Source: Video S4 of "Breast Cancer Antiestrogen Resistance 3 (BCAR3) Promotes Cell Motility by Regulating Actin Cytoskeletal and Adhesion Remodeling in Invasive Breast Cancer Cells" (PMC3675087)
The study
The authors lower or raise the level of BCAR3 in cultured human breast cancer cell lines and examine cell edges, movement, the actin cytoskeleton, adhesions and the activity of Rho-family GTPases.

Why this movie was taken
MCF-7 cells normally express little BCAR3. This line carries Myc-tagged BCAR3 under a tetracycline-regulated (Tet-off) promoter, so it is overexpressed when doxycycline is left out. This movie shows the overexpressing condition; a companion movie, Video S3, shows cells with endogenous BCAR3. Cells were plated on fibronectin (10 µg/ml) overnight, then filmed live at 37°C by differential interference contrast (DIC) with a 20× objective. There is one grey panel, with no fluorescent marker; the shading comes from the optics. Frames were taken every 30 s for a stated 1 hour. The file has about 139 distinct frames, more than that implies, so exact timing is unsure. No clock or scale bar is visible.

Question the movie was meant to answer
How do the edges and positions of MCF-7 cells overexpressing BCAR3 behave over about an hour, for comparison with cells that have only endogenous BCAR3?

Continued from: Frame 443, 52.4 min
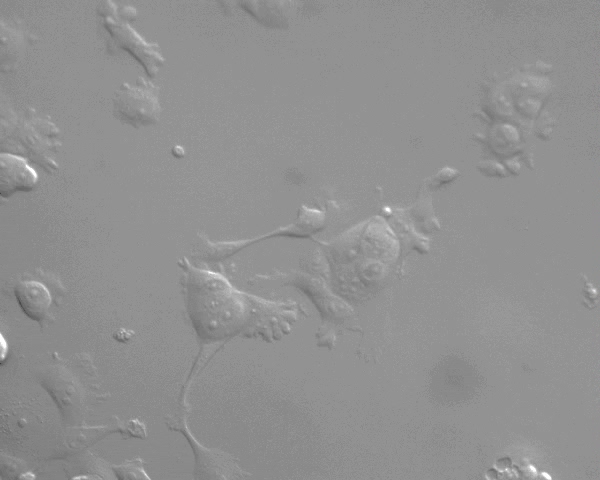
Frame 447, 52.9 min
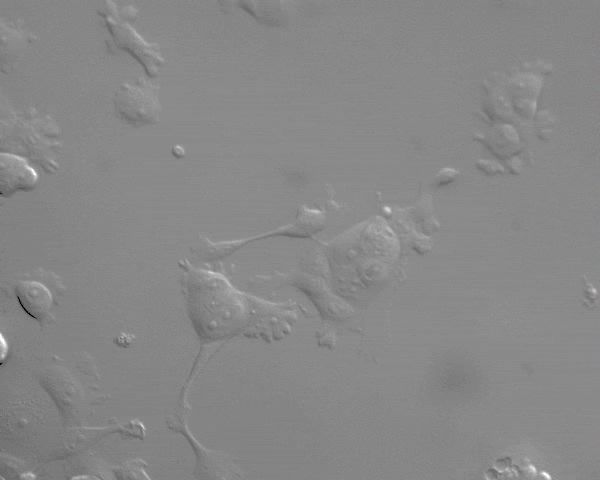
The cells keep their positions and main attachments over this half minute, so what turns over is confined to small ruffles and knobs. The oval cell stays narrow, with its nucleus nearly in place and its thin sheet and short tail still present. The contraction seen in the last note has paused rather than become travel. The sharp black arc along its rear is an imaging effect on a steep edge, not a gap or new contraction.

In the crowded corner, the process still holds its length while its crumpled tip opens into an angular fold with a raised outer rim. This fits a ruffle unfolding better than a bleb, probably through local branched actin turnover.

The neighbouring cluster's concave edge and unbroken link persist, so both still bear tension. The far pair's lower knobs and the central group's stalk and lower specks look fainter, but contrast and focus change across the field, so retraction cannot be inferred.

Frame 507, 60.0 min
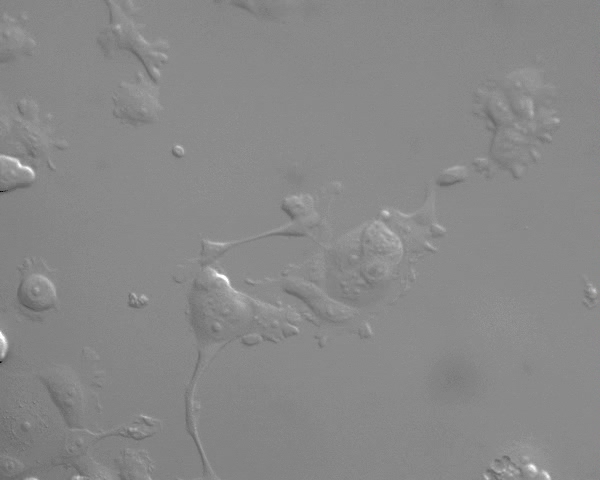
The cells end the hour still remodelling their margins, while one trailing connection carries the clearest load. The neighbouring cluster's lowest cell draws its body out of view, and its link lengthens and straightens. The small side foot that had kinked it shrinks to a knob, so release of that adhesion probably let tension pull the tail taut.

The oval cell does not turn its polarity into travel. It gradually rounds, loses its tail and shows thin membrane on new sides, with its nucleus almost in place, as if rear contraction relaxed. The far pair gives up its taut outer edge from about 56 min and fans fingers around both cells, one knob nearly meeting the central group's stalked tip. The neighbour's upper cell gathers its top fringe into a steep bulge.

Over the hour, edge activity far exceeds sustained migration, perhaps because opposing protrusions and persistent tethers resist each other. Attributing that to BCAR3 still requires Video S3.

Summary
MCF-7 cells push out thin, actin-driven sheets and ruffles, hold them with integrin adhesions on fibronectin, and pull them back through cortical tension; the molecular roles are inferred from other work. Here these activities run at opposing margins of the same cell. The central group's lamella extends until about 23 min, largely draws back by 26 min, and partly rebuilds by 29 min and again below the group from about 36 min. Anchors fail at about 26, 31–34 and 35 min, and taut edges form from about 37 min.

Some cells do travel. The neighbouring cluster's lowest cell sends out a flat lamella whose front advances steadily from about 7 to 24 min. Its nucleus follows from about 10 min, separates from the cell above from about 20 min, abuts the crowded corner, then turns away from about 37 min. It leaves view by 60 min, trailing an unbroken link. The top group shifts from about 20 min until mostly out of view, and the upper cell of the pair beside it pulls away from its partner at about 41 min. The debris between cells hardly moves, so stage drift does not explain this. The central group and far pair stay nearly in place, and the oval cell's nucleus drifts less than half a cell width out and mostly returns.

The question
Partly answered. BCAR3-overexpressing cells have very active edges that repeatedly form ruffles, fingers, knobs and lamellae, then withdraw them; compare 0.0, 15.7, 27.3 and 43.4 min. Position changes vary: the central group remains in place, whereas the neighbouring cluster's lowest cell, the top group and one cell beside it move away (27.3, 43.4 and 60.0 min). In Video S3, an isolated cell and the body of a curved cluster hardly change outline, but other margins ruffle and one pair travels. Over five minutes, image texture keeps a correlation of 0.34–0.65 in seven cell regions here and 0.42–0.91 in eight there. The direction fits BCAR3 raising edge activity, as work in other epithelial cells suggests (PMC8266394), but the ranges overlap and each condition is one field. A clear gain in travel is not shown. Focus shifts and few cells limit rates, and DIC does not report Rac, actin or adhesion turnover.

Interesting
1. Neighbours separate but stay tethered (27.3–60.0 min). This could mean that traction outweighs cohesion while a junction or trailing adhesion resists. The separation is clear, the tether's nature is not. Image E-cadherin and paxillin live, then cut the link by laser and measure recoil and cell speed.

2. Rounded knobs crowd many margins beside thin ruffles. Some may be pressure-driven blebs, implying that Rac-type protrusion and contractility are both high. Moderately unsure, since folded ruffles can look alike. Film membrane and actin markers together: a new bleb should initially lack cortical actin. Then compare Arp2/3 and ROCK inhibition, with and without doxycycline.

3. The central group's side lobe becomes a long, very thin stalk (43.4 min), and its arm later rounds into a compact knob on that stalk (50.5 and 60.0 min). The knob may be a poorly retracted protrusion pinching towards an anucleate fragment. This is speculative: complete separation was not seen, and a small cell is possible. Label nuclei and cytoplasm, then photobleach the knob to test continuity.

